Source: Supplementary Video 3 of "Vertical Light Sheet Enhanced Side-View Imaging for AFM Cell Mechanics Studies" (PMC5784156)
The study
The authors combine an atomic force microscope (AFM) with a vertical light sheet and a 45° micro-mirror, so that living cells can be filmed from the side while force is applied from above and measured.

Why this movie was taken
It is a typical recording from the combined system. A live SKOV3 human ovarian cancer cell sits on a fibronectin-coated polyacrylamide gel. A fibronectin-coated polystyrene bead (about 5 µm) on an AFM cantilever is lowered onto the cell over the nucleus, held for a few seconds and then withdrawn. Single greyscale panel, a vertical slice with up at the top; the bead comes from above. Vybrant (CM-DiI) labels membrane and SYTO 83 labels nucleic acid (nucleus); both appear in the same grey channel. No force trace or clock is shown. Playback is stated to be real time; the methods give imaging at 50 frames per second, and the file contains many repeated frames. Scale bar 10 µm.

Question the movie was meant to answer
How do the cell surface and the nucleus behave, seen from the side, as the bead is pressed on the cell and pulled away?

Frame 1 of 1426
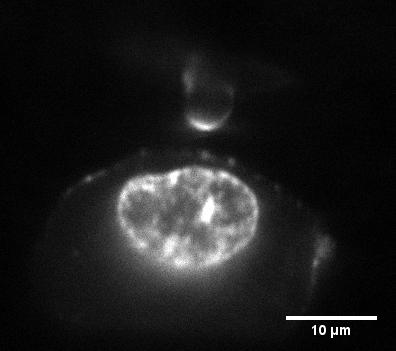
This SKOV3 cell is a pressurised, layered body: a thin plasma membrane backed by a contractile actin cortex, a soft cytoplasm, and a large nucleus stiffened by its lamina and packed chromatin. From other work, the cortex resists small, local indentation, while deeper loading passes through the cytoskeleton to the nucleus, usually the stiffest organelle. Fibronectin on the bead can also bind integrins, so withdrawal can test adhesion and membrane tethering as well as recoil.

At present the cell is unloaded. The bead hangs about 2 µm above the cell's domed top, with a dark gap of medium between them. CM-DiI marks the cell surface only in patches, along the shoulders and a brighter fold on one flank; the puncta just above the nucleus are probably membrane or vesicles near the surface. Only about 2 µm of cytoplasm and cortex separates the apex from the nucleus, so force should reach it quickly.

The nucleus is a rounded oval, about 15 by 11 µm, with a shallow dip in its upper surface that predates any contact. SYTO 83 outlines its edge, probably peripheral heterochromatin, and brightens internal clumps; the brightest could be a nucleolus or dense chromatin. These clumps can serve as internal strain markers.

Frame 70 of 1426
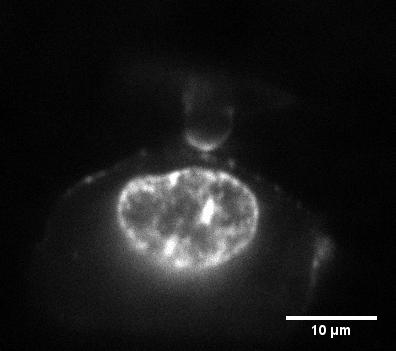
The cell is passing from unloaded to its first, very light contact, and no clear local response has developed yet. The bead descends about 2.3 µm at a fairly steady pace, closing the medium gap until its rim nearly touches the apical punctum beneath it. That punctum and its neighbour both sink by only about 0.1–0.25 µm, and roughly 0.1 µm of this is shared by the nucleus and the distant flank, so it is partly movement of the whole sample. The surface may be starting to dimple, but the shift is too small and too widespread to say so firmly. Thin fluid squeezed from the closing gap, or the glycocalyx, could also push before the membranes truly touch.

The nucleus has not visibly deformed: its outline, upper dip and chromatin clumps keep their arrangement. Probably the small load is being taken up by the cortex and the thin cytoplasm above the nucleus. Fibronectin–integrin bonds could begin forming now, but adhesion cannot be judged until withdrawal; the bead's bright rim was there before contact, so it is not evidence of attached membrane.

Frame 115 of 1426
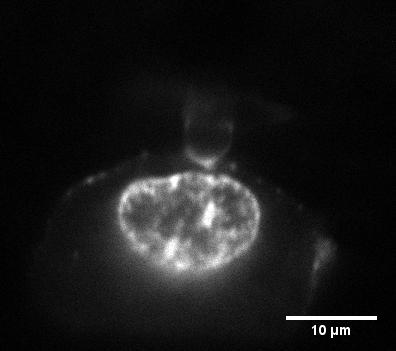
The bead's load now reaches the nucleus, and displacement fades with depth, as expected when a soft layer presses on a stiffer body. While the bead descends about 1.7 µm, the punctum beneath it sinks roughly 0.7 µm as it merges with the bead's rim, the nuclear top drops about 0.5 µm, and the internal clumps and lower edge move only 0.2–0.3 µm. The neighbouring punctum sinks only about 0.3 µm, so the surface dimple is narrow.

Most of the strain lies above the nucleus, where the bead-to-nucleus spacing falls by about 1.1 µm, close to half. Cortex and cytoplasm are probably compressing and being squeezed sideways, though the last medium or glycocalyx may account for some of the closure.

The nucleus shifts down and may flatten slightly, but its dip and chromatin arrangement persist, consistent with a stiff lamina–chromatin shell. The shoulders and flank also sink by 0.1–0.2 µm, so part of the nuclear shift could be the cell body or gel yielding, or drift.

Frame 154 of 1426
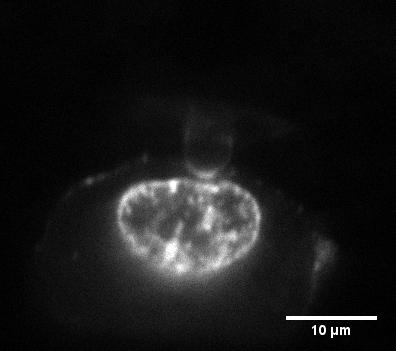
The nucleus is now clearly deforming rather than just being pushed down. As the bead descends another 1.5 µm or so at a fairly steady pace, the nuclear top beneath it sinks about 1 µm, the central chromatin clump about 0.4 µm and the lower edge only about 0.3 µm. This gradient means the nucleus is being compressed against the cytoplasm and gel below, which weakens drift or bulk sinking as the main explanation. It loses roughly 0.6–0.7 µm of height beneath the bead and widens by perhaps 0.2 µm, while its upper contour levels out, erasing the earlier dip-and-bulge shape and leaving a first shallow dent under the bead.

The layer between bead and nucleus is now thin, under 1 µm, so further descent probably transfers mostly to the lamina. The neighbouring punctum sinks by about 0.7 µm, so the surface dimple has widened.

Under the bead, chromatin forms a flatter bright band, probably squeezed beneath the envelope. The central clump dims while a streak above the lower clump sharpens, which could be chromatin shifting through the light sheet rather than remodelling.

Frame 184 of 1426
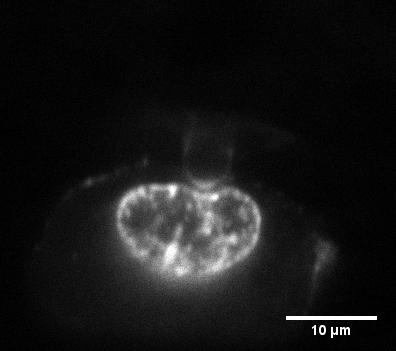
The nucleus has passed from flattening to local indentation, as its envelope now bends inward beneath the bead. The bead descends about 1 µm at a steady pace, and the chromatin band under it sinks almost as far, so the remaining layer between them hardly thins. It has probably been squeezed close to its limit and now passes displacement straight to the lamina.

The nuclear roof beside the bead sinks only about 0.4–0.5 µm, leaving a shallow notch between two raised shoulders. The lower clumps move about 0.3–0.4 µm and the lower edge about 0.2 µm, while the nucleus widens by roughly 0.2 µm. A shell under tension would spread load this way, bending at the contact while drawing its neighbours down. The smooth deepening gives no sign of rupture.

The band curves to follow the bead, consistent with peripheral chromatin moving with the lamina. The central clump dims and looks more broken up, perhaps by strain or by leaving the imaged slice. The nearby cell surface also sinks, so the cortex shares the load.

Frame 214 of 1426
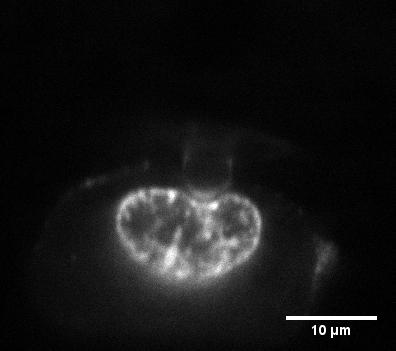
The nucleus keeps folding inward under the bead, and its envelope now wraps partly around the contact, giving the cross-section a heart shape. The bead sinks steadily by about 1.2 µm. The chromatin band beneath it follows by roughly 1.0 µm, but the roof beside it falls only 0.4–0.7 µm, so the notch deepens and sharpens. The thin layer between them barely shrinks further, which supports near-direct loading of the lamina.

Strain also spreads downward: the central clump drops about 0.6 µm and the lower clumps 0.3–0.4 µm. Chromatin beneath the notch is therefore being shortened, probably pushing nucleoplasm sideways; the nucleus widens slightly, by about 0.2 µm at most. Lower clumps now move a larger share of the bead's travel, perhaps because the cytoplasm and gel underneath are yielding too.

The far shoulder of the cell hardly moves, so deformation remains concentrated over the nucleus. The nuclear rim stays smooth, with no visible bleb or chromatin spill, and clumps keep their relative order, consistent with passive deformation rather than remodelling.

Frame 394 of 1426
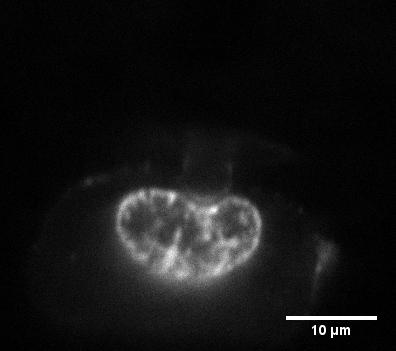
The nucleus reaches the end of active loading almost at once and then keeps yielding slowly under a held bead. The bead's steady descent ends within the first 10 frames or so. Over the next 80 frames, about 1.6 s at the stated 50 frames per second, it settles another 0.3 µm at a falling rate. The chromatin at the notch follows by about 0.3 µm and the central clump and nuclear roof by about 0.2 µm, while the lower edge, lower clumps and cell flank move less than 0.1 µm. This late strain is therefore concentrated near the contact, which argues against sample drift.

That decaying motion is what viscoelastic creep would look like, with cytoskeletal and chromatin links slipping and fluid leaving the compressed region. In a companion recording of another cell, the force stayed near 70 nN through the dwell; if this hold was run the same way, the nucleus is creeping under nearly constant load. No force trace is available here, so stress relaxation cannot be excluded.

The last part of the interval adds only a shift of about 0.1 µm shared with the flank, so the notch, shoulders and clump order are then stable. The flank fold now stands about 0.3 µm further out than before contact, so the cell body has probably bulged sideways. The rim remains continuous in this slice, with no bleb, and the gradual dimming is probably bleaching rather than chromatin loss.

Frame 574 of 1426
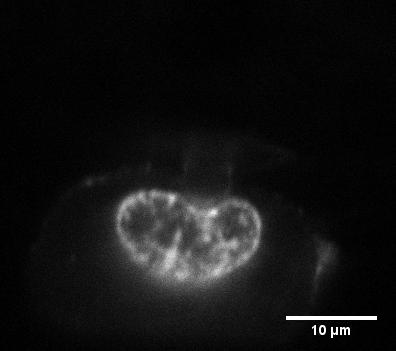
The nucleus stays folded under the sustained load, with no further deformation that can be separated from movement of the whole sample. The bead, the notch chromatin, the nuclear roof, the central clump and the distant flank fold all sink by roughly 0.1–0.2 µm together. The flank carries almost none of the local strain, so a shift it shares is more likely slow drift of the sample or image than creep under the bead.

Measured against the flank, the notch deepens by less than 0.1 µm. The slow yielding seen just after loading has therefore levelled off, as expected of a body that behaves as a viscoelastic solid on this timescale rather than one that keeps flowing. Without a force trace, it remains unknown whether the load is constant or slowly relaxing.

The chromatin clumps keep their order and the rim stays continuous, so the nucleus shows no active escape or rupture in this slice. Whether its strain is stored elastically or dissipated will show only in recoil at withdrawal.

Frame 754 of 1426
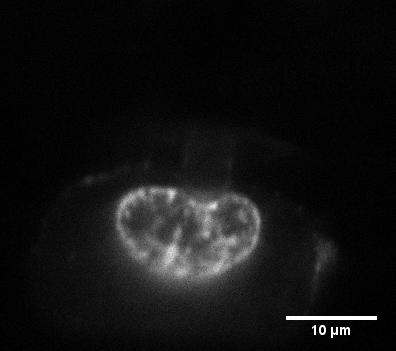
The nucleus holds its folded shape for most of this interval, then begins to spring back as the bead starts to withdraw. During the hold, the notch, roof and clumps stay put to within about 0.1 µm, so nearly 10 s of loading at 50 frames per second brings no further yielding.

From about frame 720, the faint bead rim rises by roughly 0.7 µm. The bright chromatin at the notch follows by 0.7–0.8 µm, the nuclear roof beside it by 0.4–0.5 µm and the lower edge by only 0.3–0.4 µm. This gradient mirrors loading, and the notch becomes shallower without a visible delay. Some strain was therefore probably stored elastically in the lamina, chromatin and surrounding cytoskeleton, and did not fully dissipate during the hold.

The cell surface probably remains in contact, so recoil alone could drive this recovery; bead adhesion pulling through the cortex could also contribute. The flank fold rises by only about 0.1 µm, arguing against whole-sample drift.

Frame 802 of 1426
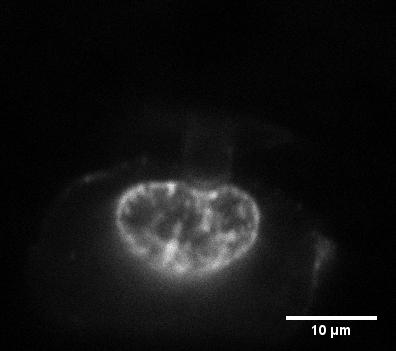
The nucleus keeps unfolding as the bead withdraws, and recoil keeps pace with unloading. The bead's rim rises steadily by about 1.4 µm; the chromatin at the notch follows by about 1.3 µm, the roof on either side by 0.5–0.9 µm, the lower clumps by roughly 0.5 µm and the lower edge by about 0.4 µm. The notch loses about a third of its depth and the nucleus regains height beneath it, with at most slight narrowing.

The lamina and compressed chromatin are probably releasing stored elastic strain, while the rising lower edge suggests that cytoplasm or gel underneath is rebounding too. With the nucleus still indented, the bead is probably still pressing on it, so recovery need not involve adhesive pulling. Any viscous lag is too small to see at this speed.

The far flank rises about 0.2 µm and draws in by about 0.1 µm, so the cell's slight sideways bulge is also relaxing. Chromatin clumps keep their order, consistent with largely reversible deformation so far.

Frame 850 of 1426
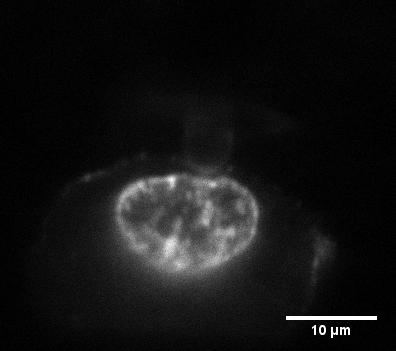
The nucleus is now close to flat-topped again, and the layer squeezed between it and the bead is starting to refill. The bead rises about 1.5 µm and the chromatin at the notch follows by roughly 1.3 µm. The roof close to the contact on either side gains 0.8–0.9 µm, while the lower clumps and lower edge gain about 0.4 µm. The notch therefore loses around half of its remaining depth, leaving a shallow saddle, and the nucleus regains about 0.8–0.9 µm of height beneath it while narrowing barely, if at all.

A faint arc, probably plasma membrane and cortex against the bead, now stands apart from the nuclear envelope. Cytoplasm is probably flowing back between them as pressure falls, although adhesion holding the surface to the bead could help open this space.

The chromatin clump below the notch looks more compact and brighter, from released strain or from returning to the imaged slice. The clumps keep their order, supporting reversible deformation of lamina and chromatin.

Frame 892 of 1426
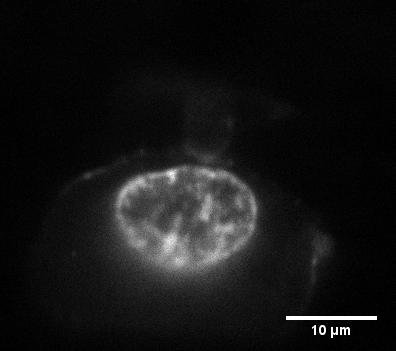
The nucleus has lost its saddle and regained a convex roof, so most of the imposed indentation now looks reversed. The bead rises steadily by about 1.5 µm; the peripheral chromatin beneath it rises by about 1.2 µm, the roof further to the side by 0.5–0.9 µm, and the lower clumps and lower edge by only 0.3–0.4 µm. The roof under the bead is now back near its unloaded height, and the nucleus narrows by perhaps 0.2 µm. A slight dip beside a bulge is reappearing in the upper contour, suggesting that the lamina and chromatin are returning toward their earlier shape.

The bead now outpaces the envelope, so the layer between them thickens by roughly 0.3 µm, probably as cytoplasm flows back and the cortex recovers. The membrane arc still follows the bead, with no clear medium gap, although the bead is still about 1 µm below the height of first contact. Continued unloading or early adhesive pulling could both explain this. In companion recordings of other cells on the same instrument, the net force turned from push to pull about 2 s after withdrawal began, well before separation, so pulling may already have started here. The central clump lengthens upright, consistent with vertical strain release.

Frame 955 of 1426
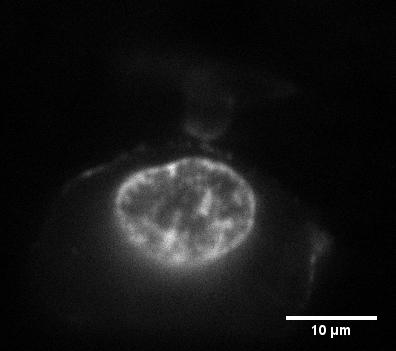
The bead has begun to pull the cell upward: the nuclear roof now rises past its resting height instead of settling at it. The bead rises steadily by about 2.4 µm, and the roof beneath it, which started this interval near its unloaded height, climbs about 1 µm higher, although it lags more and more. The side of the roof rises roughly 0.7 µm, and the internal clumps and lower edge about 0.4–0.6 µm. Elastic recoil alone should stop near the resting shape, so adhesion, probably fibronectin–integrin bonds, is likely loading the cortex and, through it, the nucleus.

The bead is now more than 1 µm above its first-contact height, yet the surface is still being lifted. Late in the interval, small membrane puncta separate from the bead's rim and form a faint oblique trail between it and the nucleus. The punctum nearest the bead sits about 1 µm above its unloaded level and its neighbour about 0.5 µm above, so this trail is probably apical membrane drawn up into a low cone.

The nucleus is not drawn into a sharp peak; its roof has become a broad dome. The pull is therefore spread before it reaches the envelope, perhaps by cortical actin, by nuclear–cytoskeletal links or by the cytoplasm in between. The flank also rises and draws inward by about 0.2 µm, so the whole cell body shares the load.

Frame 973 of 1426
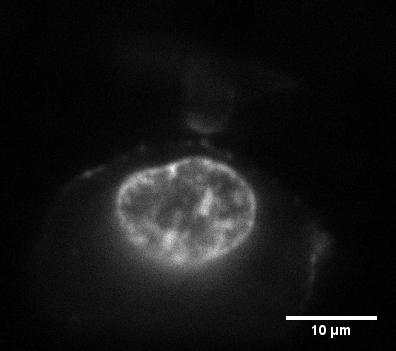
The adhesion reaches its peak pull and then begins to fail in steps. At first the bead keeps drawing the cell up: the nuclear roof rises another 0.2 µm to about 1 µm above rest, and the punctum nearest the bead rises about 0.3 µm to some 1.4 µm above rest. Then, between about frames 967 and 970, the roof, the lower clumps and the neighbouring punctum all drop by 0.15–0.2 µm within three frames, and the flank by about 0.1 µm, while the bead goes on rising. A shift of the whole image cannot explain motion in opposite directions, so some of the links holding the surface have probably broken and the cell has recoiled part of the way.

The nucleus is still stretched. Its lower edge is raised less than its roof, which leaves it roughly 0.5 µm taller than at rest. The central punctum barely fell at the first slip and lags afterwards, so the remaining attachment is probably narrow and centred beneath the bead.

A dark gap of nearly 1 µm separates that punctum from the bead, yet the cell remains lifted, so a link too thin or too faint for this label must still carry tension. In other AFM work, detachment from living cells combines breaks of cytoskeleton-anchored bonds with thin membrane tethers (PMC6201909); which kind holds here cannot be seen.

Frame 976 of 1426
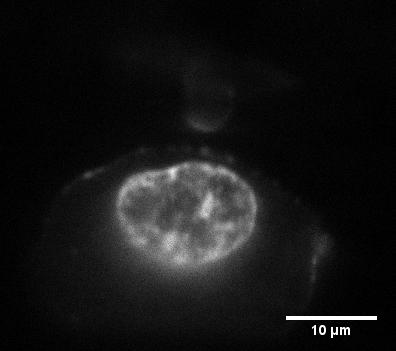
The cell surface snaps away from the bead, releasing most of the tension that had been pulling upward on cortex and nucleus. Within three frames, 0.06 s at 50 frames per second, the punctum beneath the bead drops by about 0.5–0.8 µm, while its neighbour drops only about 0.3 µm. The apical puncta now lie along a smooth dome, with nearly 2 µm of dark medium beneath the bead. The bead rises by about 0.2 µm over the same frames, roughly twice its usual step, as a freed cantilever might.

The nuclear roof falls with them by about 0.4 µm, the central clump by about 0.4 µm, the lower clumps by 0.2 µm and the lower edge by less than 0.2 µm. The nucleus was therefore being stretched vertically, probably through cortex and cytoskeleton or the cytoplasm between, and part of that stretch is recovered almost at once, as in an elastic body.

This second, larger slip is probably the failure of the remaining fibronectin–integrin bonds, or of a membrane link too faint to see. The flank also drops by nearly 0.2 µm, so the pull had reached the whole cell body.

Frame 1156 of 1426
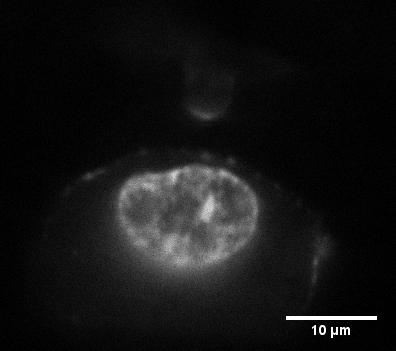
The nucleus and cell surface finish the remaining recoil and then come to rest, free of the bead. Within the first 30 frames or so after detachment, the punctum that had been under the bead sinks another 0.5 µm, the nuclear roof about 0.3 µm and the central chromatin clump about 0.2 µm, while the lower edge moves only about 0.1 µm. Nearly half of this happens in the first three frames and the rest more slowly. The gradient suggests that residual upward strain is relaxing through the cortex, cytoplasm and nucleus, perhaps slowed by viscous drag; a weak, invisible tether letting go could look the same. The shoulder and flank also shift by up to 0.2 µm, so part of the motion may be sample movement.

The bead rises about 1.2 µm and then stops, leaving a gap of nearly 4 µm of medium. Afterwards the surface, nuclear contour and clumps hold still. The nucleus measures about 15 by 11 µm, with its original dip and a continuous rim, so its deformation was largely reversible at this resolution. No repair or active remodelling is visible.

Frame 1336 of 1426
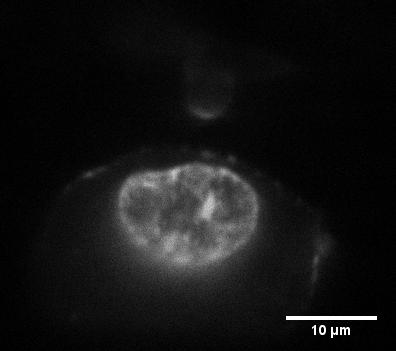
The cell and its nucleus stay at rest, with no visible change in shape. The apical puncta, nuclear roof, lower edge, flank and even the detached bead all shift upward together by about 0.1–0.3 µm, which points to slight movement of the whole sample or image rather than further recoil. The relaxation seen just after detachment has therefore levelled off, and any slower viscous recovery is below what this movie can resolve.

The puncta keep their places along the domed surface, and the medium gap stays open, so no remaining membrane link is visibly pulling the cell upward. The nucleus keeps its dip-and-bulge roof, clump order and continuous rim, with no delayed bleb or chromatin spill in this slice. This supports largely reversible deformation of the lamina and chromatin. Active responses such as actin reinforcement or chromatin remodelling usually take longer in other cells, so stillness here does not exclude them, or molecular damage too small to see.

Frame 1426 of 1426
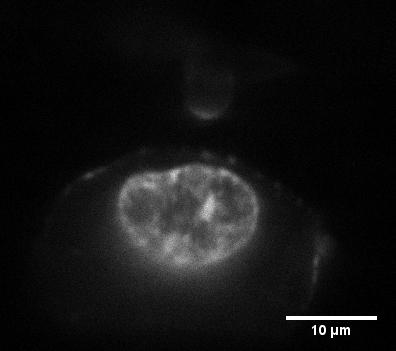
The cell and nucleus remain at mechanical rest, with no visible change to the end of the recording. The apical puncta, nuclear dip-and-bulge roof, lower edge and chromatin clumps keep their positions to within about 0.2 µm, and the rim stays continuous in this slice. The bead is still parked nearly 4 µm above the surface, and nothing visible links it to the cell.

This stillness means that no slow recoil, delayed bleb or collapse followed the brief relaxation after detachment. The lamina, chromatin and surrounding cytoskeleton probably behaved as a viscoelastic solid: they returned close to their starting shape, although some energy may have been dissipated on the way. Shape alone shows that the deformation was reversible, and only the force curve could show how much energy was returned. Slower cortical or chromatin remodelling could still follow beyond this short window.

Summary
The cell carries load through layers in series: membrane and cortex, thin apical cytoplasm, nucleus, then the cytoplasm and gel below. No clock is shown, so times are frame numbers; at 50 frames per second the file would last about 28 s, and the hold of about 500 frames would last 10 s, matching the dwell in companion recordings.

The bead reached the surface at about frames 70–90. By frame 115 the nucleus was sinking, by 154 it was flattening, and by 184 its envelope was folding in beneath the bead. The bead's descent ended near frame 220. Over the next 80 frames the bead and notch settled another 0.3 µm, a decaying creep confined to the region near the contact; later shifts during the hold were shared by the whole sample. From about frame 720 the nucleus unfolded as the bead rose, becoming convex by 892, when its roof was back near its unloaded height. The bead then pulled it further: at 967 its roof and the punctum under the bead stood about 1.0 and 1.4 µm above rest. Contact failed in steps, with a small slip at 967–970 and a larger one at 973–976. Most recoil ended about 30 frames later, and the cell then stayed close to its starting shape until frame 1426.

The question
The movie answers the shape question clearly and the mechanical question only partly. Under the bead, the surface dimples and the nucleus is pushed down, flattened and then indented (frames 115–220), with displacement fading with depth. On withdrawal the nucleus unfolds with no visible lag (720–892). The bead then pulls the surface and nucleus upward (892–967) until they slip free in two visible steps (967–976), and both return near their starting shape (compare frames 1 and 1426). The rim stays continuous in this slice.

Without a force trace, the movie cannot give stiffness, adhesion force, stress relaxation or dissipated energy. Patchy membrane label also leaves the exact contact and any thin tether unseen. This is one cell and one slice.

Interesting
1. Surface adhesion stretches the nucleus. At frame 967 it is about 0.5–0.7 µm taller than at rest, and its roof falls at each slip. The movement is fairly certain; the link is not. Actin and LINC complexes could carry the pull, or the cytoplasm could. Compare non-adhesive beads, dominant-negative KASH and latrunculin.

2. Detachment is stepwise and its recoil has two phases: drops within three frames or so, then a slower return over about 30. The slow part could be viscoelastic relaxation or a further, invisible link breaking; I am moderately sure of the phases. Force traces of other cells in the companion recordings also fall in several steps. Synchronised force curves and a brighter membrane label would separate these.

3. The nucleus widens little while losing height. At frame 300 it is nearly 3 µm shorter beneath the notch, yet only about 0.4 µm wider. Meanwhile the cell's flank bulges out by about 0.3 µm and draws back on unloading, so displaced cytoplasm probably goes sideways. Regions of the nucleus beside the notch, out-of-plane bulging or fluid loss could take up the nuclear volume. I am unsure which; fast volumetric imaging of a lamina marker during loading would test it.

